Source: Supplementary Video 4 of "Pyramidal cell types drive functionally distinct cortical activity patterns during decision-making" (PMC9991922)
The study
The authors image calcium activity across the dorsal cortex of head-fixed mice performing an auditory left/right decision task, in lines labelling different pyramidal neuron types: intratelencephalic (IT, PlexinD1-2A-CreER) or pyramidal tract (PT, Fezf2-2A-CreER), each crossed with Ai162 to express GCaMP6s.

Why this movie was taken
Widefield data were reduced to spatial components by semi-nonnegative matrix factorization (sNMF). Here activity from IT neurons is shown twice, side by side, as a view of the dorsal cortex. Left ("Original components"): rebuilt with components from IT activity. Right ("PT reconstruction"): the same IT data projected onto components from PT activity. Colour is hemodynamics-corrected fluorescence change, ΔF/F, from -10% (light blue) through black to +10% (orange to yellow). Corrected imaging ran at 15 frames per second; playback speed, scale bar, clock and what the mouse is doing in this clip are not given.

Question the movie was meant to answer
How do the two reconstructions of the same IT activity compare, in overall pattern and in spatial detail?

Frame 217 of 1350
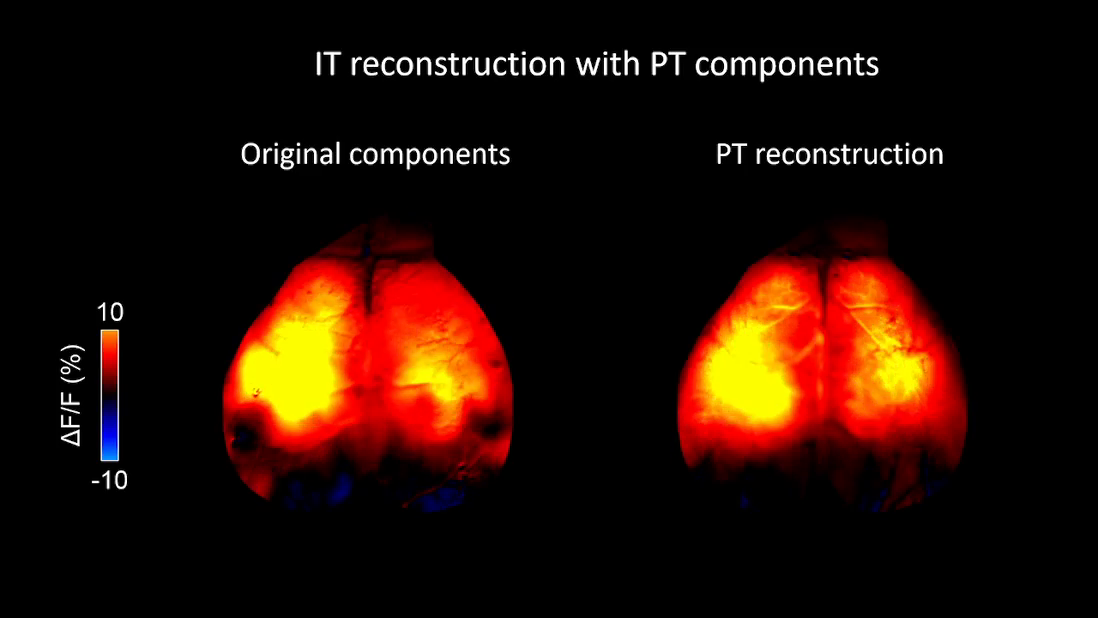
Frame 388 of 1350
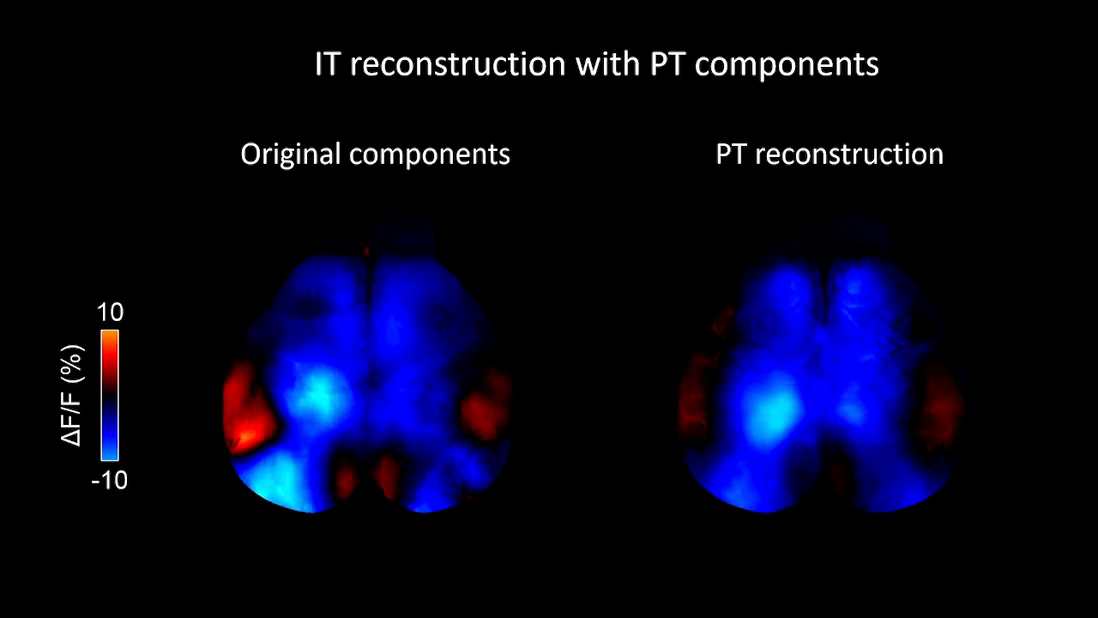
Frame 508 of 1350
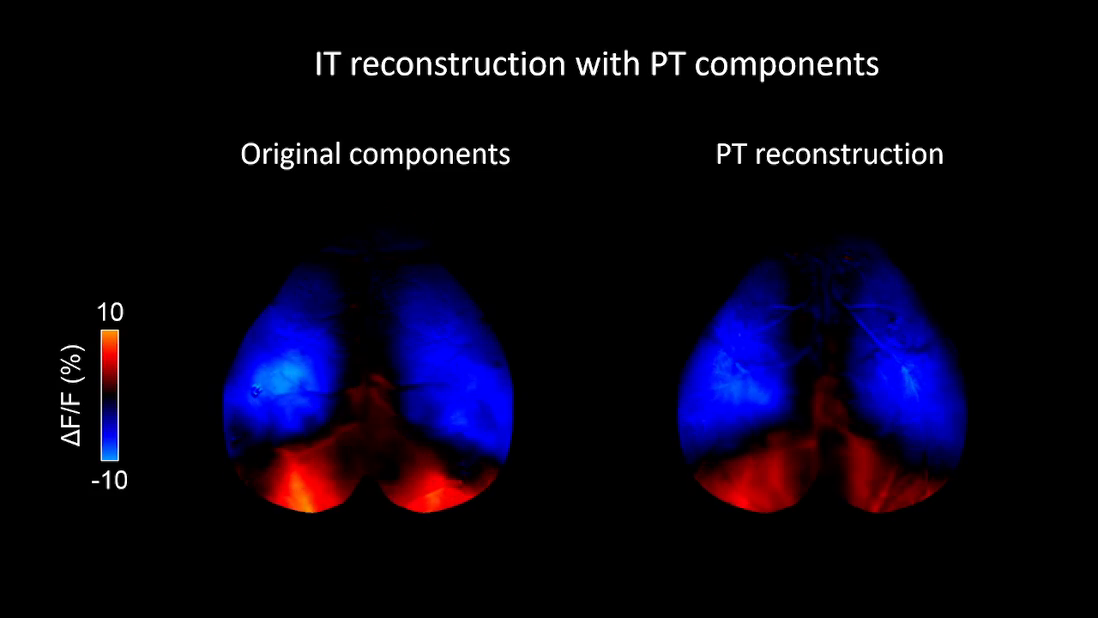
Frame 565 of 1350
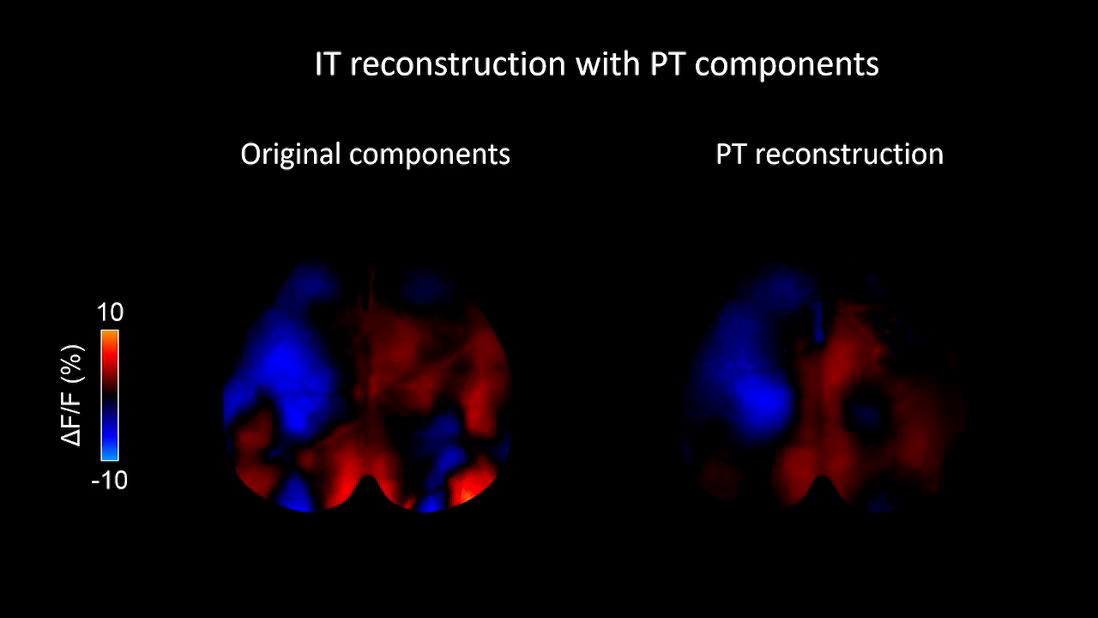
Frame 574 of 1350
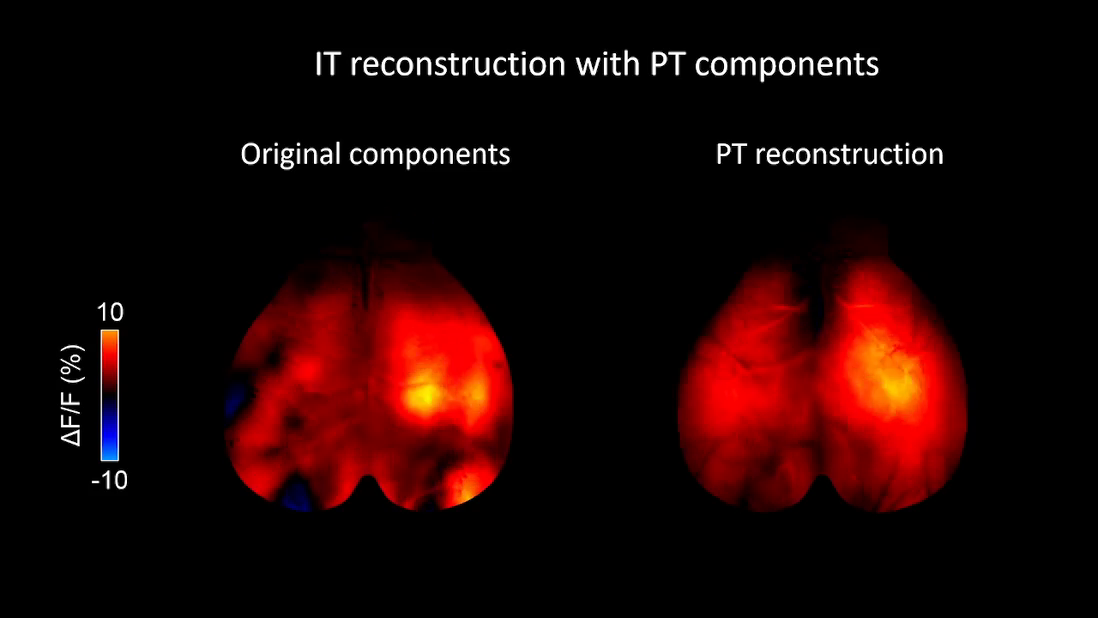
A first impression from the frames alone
A lateral IT territory stays near or below baseline during cortex-wide surges, and PT components fill it. Seen: surges exceeding +10% leave a small dark or negative lateral spot in every clip (231, 270, 616, 1001, 1348), close to the site of the active lateral foci seen at 39, 385-424 and 809. The same IT territory is thus active when the cortex is low and left out when it surges. The PT version mostly fills it. Established knowledge: auditory cortex is on average suppressed during locomotion. Inference: movement-related suppression of auditory IT neurons, which PT components may not represent. The pocket changes side and depth, which favours physiology over a fixed dead spot.

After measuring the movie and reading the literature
A side patch partly skips cortex-wide activity surges
In one recording of IT neurons, a small patch on each side of the cortex rises less than its surroundings during cortex-wide surges, or starts from a lower level, and patterns borrowed from PT neurons partly erase the difference; the paper's own average maps already show a patch of this kind.

The tests that the reader's explanation needs, regression on movement and tone mapping, cannot be run: the movie has no behaviour or sound record. The sharper wording also fails. Across four surges and two hemispheres the patch averages at or below +1% in 1 of 8 cases; it is under half its surround in 6 of 8 and below it in 8 of 8.

What is seen is still clear. In this one IT recording, the map of correlation with the whole-brain signal has two mirror-placed holes at the lateral edge (minimum r 0.15 and 0.12, most cortex 0.8-0.9). They are not dead tissue: they swing from about -10 to +12% and track each other across the midline once the global signal is removed (r 0.62). From trough to peak they rise in 8 of 8 cases, though less than their surround. So a dark patch mostly means its own slow signal was low when the surge came. That speaks against active suppression by movement, as do the paper's auditory IT trace, which rises after the response, and raised ongoing auditory activity in locomotion (PMC10499203).

The PT panel does fill the patch, clearly in 5 of 8 cases and by 1% or less in 3. This need not reflect PT biology. Blurring the IT data to a similar overall fit fills it as well; IT's own three-component fit, matched in quality but tuned to this clip, keeps it. Loss of fine detail is enough.

The site is less surely auditory than assumed: by eye it lies at the rear of the paper's whisker polygon, medial to its auditory circle.

Of three independent recordings in other cell types, none clearly repeats it: absent in PT, weak in EMX, equivocal in corticostriatal neurons. The other IT movie is the same recording. With one mouse per type, a cell-type difference is not shown by the movies.

The source plots most of this. Its average IT map (4 mice) at initiation has near-zero lateral patches there, turning blue in the stimulus period; IT whisker and auditory areas are loosely coupled, PT tightly; and it states that PT components lose fine features, citing this video. It does not single out the patch in what I read; Figs 6, 8 and ED Figs 6, 7, 9, 10 were not opened. Best reading, inferred at about 65%: a lateral sensory IT territory whose own bilateral signal adds to a shared surge. Its cause is untested.

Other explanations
1. Movement-related suppression of auditory IT neurons (first reader). Test needed: regression on running, licking and face motion, plus tone mapping; neither can be run from the movie. Against: pocket rises in 8 of 8 onsets; the paper's auditory IT trace rises to about +1 SDU after the response; PMC10499203 reports increased ongoing auditory L2/3 activity in locomotion. Likelihood 0.1.
2. Task-period (stimulus) suppression of lateral sensory IT cortex, overlapping initiation or movement surges. For: Fig. 3c,d and Fig. 7d. Untestable without trial times. Compatible with the best explanation; 0.5 as a contributor.
3. Generic loss of fine detail explains the PT filling. Tested, mixed result. Blurring IT data (sigma 15 half-px; overall R2 0.86, PT 0.84) fills the pocket as well: pocket R2 0.44/0.51, r with global 0.86/0.76. But IT's own 3-component SVD, at matched R2 0.84, keeps it (r 0.31/0.25); with 2 components (R2 0.77) it is filled (0.74/0.55). The SVD is fitted to this clip, so it is an optimistic comparison. Generic loss is sufficient and not excluded: 0.6. PT components from several mice or IT components from other mice, the proper control, are not available.
4. Vessel, edge or hemodynamic over-correction. Against: large bilateral swings, centres 9-11 half-px inside the mask. Violet channel not shown, so over-correction stays open. 0.1.

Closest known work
Nearest, opened: PMC9991922 (source; passages and figures): same lateral IT patch in averages, loose IT coupling of SSw and Aud, fine detail lost with PT components. Left as new: only the surge-by-surge description in one recording. PMC10499203 (opened in passages): locomotion reduces baseline-subtracted sound responses but raises ongoing L2/3 auditory activity, opposing the reader's inference; no IT/PT split, not mesoscale. PMC5883328 (search result only, abstract truncated): arousal effects on sensory cortex depend on modality. PMC8058405 (search result only): movement has opposing effects on visual and auditory cortex. PMC7179949 (search result only): LocaNMF method.

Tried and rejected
'Near or below baseline in surges': holds in 1 of 8 hemisphere-surge means. 'In every clip': fails for the left pocket at 955-994 and 1327-1348. Negative coupling: overall r +0.27/+0.26, frame-to-frame changes r 0.51/0.63; only the left pocket in frames 1-304 is negative (-0.35). Fixed dead spot: rejected. Saturation: 1.4% of values, pockets unaffected. PT filling as a cell-type signature: weakened, since blur of similar fit fills the pocket too. My earlier surge means touched a splice frame; recomputed without it, same conclusion. A check ran out of memory and was redone in a check.

